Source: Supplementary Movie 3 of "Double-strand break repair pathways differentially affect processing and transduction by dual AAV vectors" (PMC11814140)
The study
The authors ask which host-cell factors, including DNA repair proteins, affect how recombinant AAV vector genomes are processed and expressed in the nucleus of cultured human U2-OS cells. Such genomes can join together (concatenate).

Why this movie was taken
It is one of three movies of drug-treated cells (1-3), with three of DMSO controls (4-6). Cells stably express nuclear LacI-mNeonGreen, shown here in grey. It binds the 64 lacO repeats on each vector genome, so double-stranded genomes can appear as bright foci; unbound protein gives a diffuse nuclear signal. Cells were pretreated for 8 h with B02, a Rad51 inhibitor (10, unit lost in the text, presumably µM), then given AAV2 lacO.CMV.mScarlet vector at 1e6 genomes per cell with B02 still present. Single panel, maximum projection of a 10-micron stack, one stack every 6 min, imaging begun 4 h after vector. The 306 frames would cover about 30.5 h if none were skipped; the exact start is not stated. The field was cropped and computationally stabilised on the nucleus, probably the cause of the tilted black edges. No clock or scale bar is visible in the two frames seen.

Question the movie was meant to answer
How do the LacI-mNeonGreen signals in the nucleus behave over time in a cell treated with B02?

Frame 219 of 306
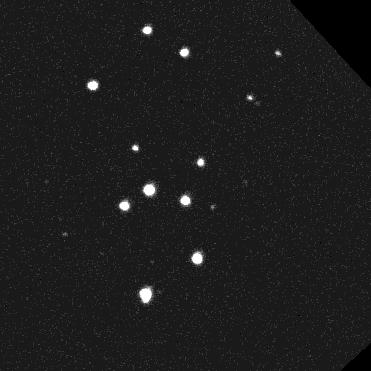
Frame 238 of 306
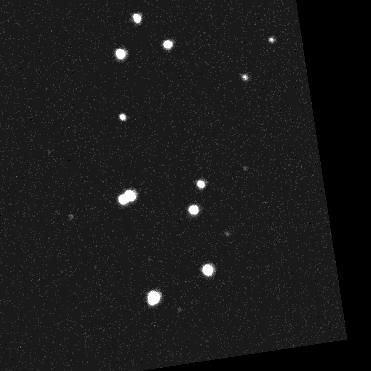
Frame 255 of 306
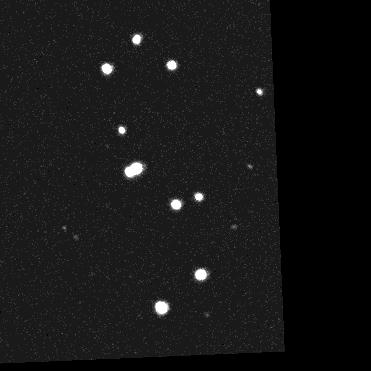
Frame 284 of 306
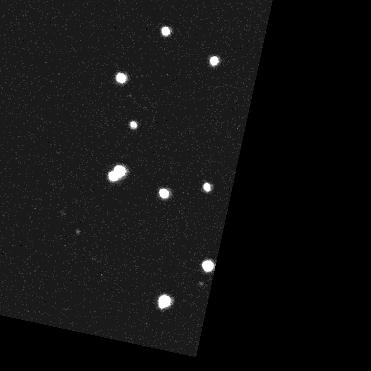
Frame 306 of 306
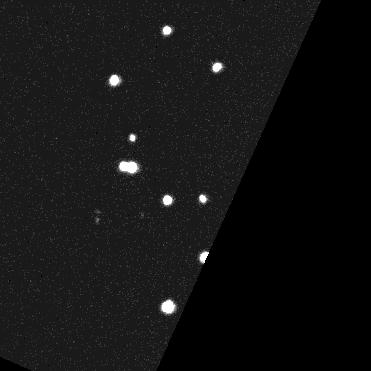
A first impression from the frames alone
Two large clusters stay attached for about 7.9 h and tumble together, but do not coalesce. The two lobes reappear after every round phase, with similar spacing and a different axis: near vertical at 244, horizontal at 271, diagonal at 284, round at 297 and horizontal at 306. Liquid-like bodies in contact this long would usually round up into one. Lasting contact with a freely changing axis better fits two solid or polymer-like clusters joined by a short flexible link, such as joined vector DNA, a shared chromatin domain or LacI bridging. The movie may therefore show linkage between clusters that is distinct from blending of their contents.

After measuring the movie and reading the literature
Two vector-DNA clusters join but stay two-lobed
In one drug-treated nucleus, two large glowing clusters of gene-therapy vector DNA met and stayed together for the last 7.9 hours, swivelling while two lobes kept reappearing at the same spacing, whereas four other joined bodies in the same movie set became rounder.

Three tests the claim needs cannot be run from these files: depth, mixing of contents and the nature of the bond. The movie is a maximum projection, signals are saturated and no perturbation releases LacI.

What is seen is one pair. In a B02-treated nucleus, two bright clusters of LacI-labelled AAV genomes move separately, 55 px apart at frame 180 and 20 px at 222, and meet at about 227. They do not separate again in 80 frames, 7.9 h if none are missing. A fit that models clipping gives a median spacing of 7.0 px and a maximum of 8.45; 67 of 77 frames need two lobes, against 0 of 11 for a real single focus. The spacing ceiling is 8.5 px early and 8.2 px at frame 306, with a dip to 7.3 between. The lobes keep unequal widths. The axis swings over about 110 degrees while the nucleus turns by only a few, so the pair swivels; 'tumbles' is too strong.

Chance proximity is unlikely: none of 5,000 simulated free pairs stayed this close at steps of 2-4 px, though 3.5% did at 1 px. Another pair in this nucleus approached and parted. Fixed length with tilt would explain the near-round episodes, but the single-focus control gives false separations up to 3.6 px, so partial overlap then cannot be excluded.

The count limits the claim. Of five bright contact bodies followed in three B02 cells, only this one kept two lobes with an undiminished ceiling. The Movie 1 pair declines from 9.4 to about 5 px; two Movie 2 bodies and the bottom body here become rounder. So these clusters do not generally resist merging, and this pair may be slow rather than blocked. DMSO movies have no persistent bright doublet, but few bright foci, and their dim candidates are undecidable; B02 dependence is untested.

Cause is unknown: joined DNA, LacI bridging, an ND10 body or chromatin-retarded coalescence remain open.

The source paper reports fusing foci, and its review file recognises transient touch or irreversible merging to one focus, read as covalent linkage. Figures 3, 4 and 6 and the supplementary figures show no contact dynamics. What is left as new is one measured intermediate: lasting association without becoming one round focus. Z-stacks, unsaturated intensities, two-colour arrays and a dimer-only LacI would decide.

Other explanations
All bond types are inferred, none tested.
1. Covalent concatenation giving a flexible link (about 25%): fits no separation; no molecular evidence.
2. LacI bridging or self-association (about 30%): many operators per genome; full-length LacI tetramerises (established knowledge); the passages read do not state the oligomer form. The authors' argument from non-array vectors concerns concatenation, not cluster adhesion. No test here.
3. Shared ND10/PML body or soft chromatin pocket (about 25%): lacO/LacI complexes recruit ND10 proteins. The wandering axis argues against rigid fixation only.
4. Slow or retarded coalescence (about 20%): chromatin can retard fusion through dumbbell states, and 4 of 5 bodies here do become rounder. Against it for this pair: spacing at 306 is 8.2 px.
These are shares of mechanism and may coexist. Separately:
5. Chance overlap at different depths (about 10-15%): free-walk simulation and constant ceiling argue against it; no z-data.
6. Saturation, frame repetition or stabilisation artefact (<5%): clipping can hide a narrow gap, but foci are separate beforehand, a single focus never meets the two-lobe criterion (0 of 11), and no consecutive frames are identical.

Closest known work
PMC11814140 (source, passages opened): nearest known. Same movie, reports fusing foci and two contact outcomes; what is left is one pair that is neither transient nor merged to a single focus, with its spacing measured.
PMC12178803 (passages opened): live AAV2 genomes with an ANCH tag in U2OS; argues signal strength does not reflect clustering. No joined pairs in passages read; lower dose, other tag.
PMC8613291 (passages opened): simulated nucleolar droplets, chromatin retards coalescence, dumbbell transition state. Same shape, different body, model only.
PMC3502357 (passages opened): lacO/LacI complexes recruit ND10; rival tether, not pair dynamics.
PMC8776997 (abstract only): live lacO plasmid; nuclear entry.
Ten searches; absence from print is not established.

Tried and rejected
Single-Gaussian tracking failed at 223-226; replaced by the clipped two-lobe fit. Frame 303 excluded as a fit failure at 27.9 px. The 0.0 distances of tracks 6-8 after 241 were an identity collapse; re-segmented in a check. A negative control showed that separations below about 4 px are not resolved. The automated low-threshold search for doublets flags nucleoli and noisy dim foci, so its counts are not used as doublets; the DMSO candidates viewed are undecided. Mask area does not discriminate tilt. Literal tumbling through full turns is rejected (about 110 deg). A general claim that such clusters do not coalesce is rejected: 4 of 5 bodies became rounder.

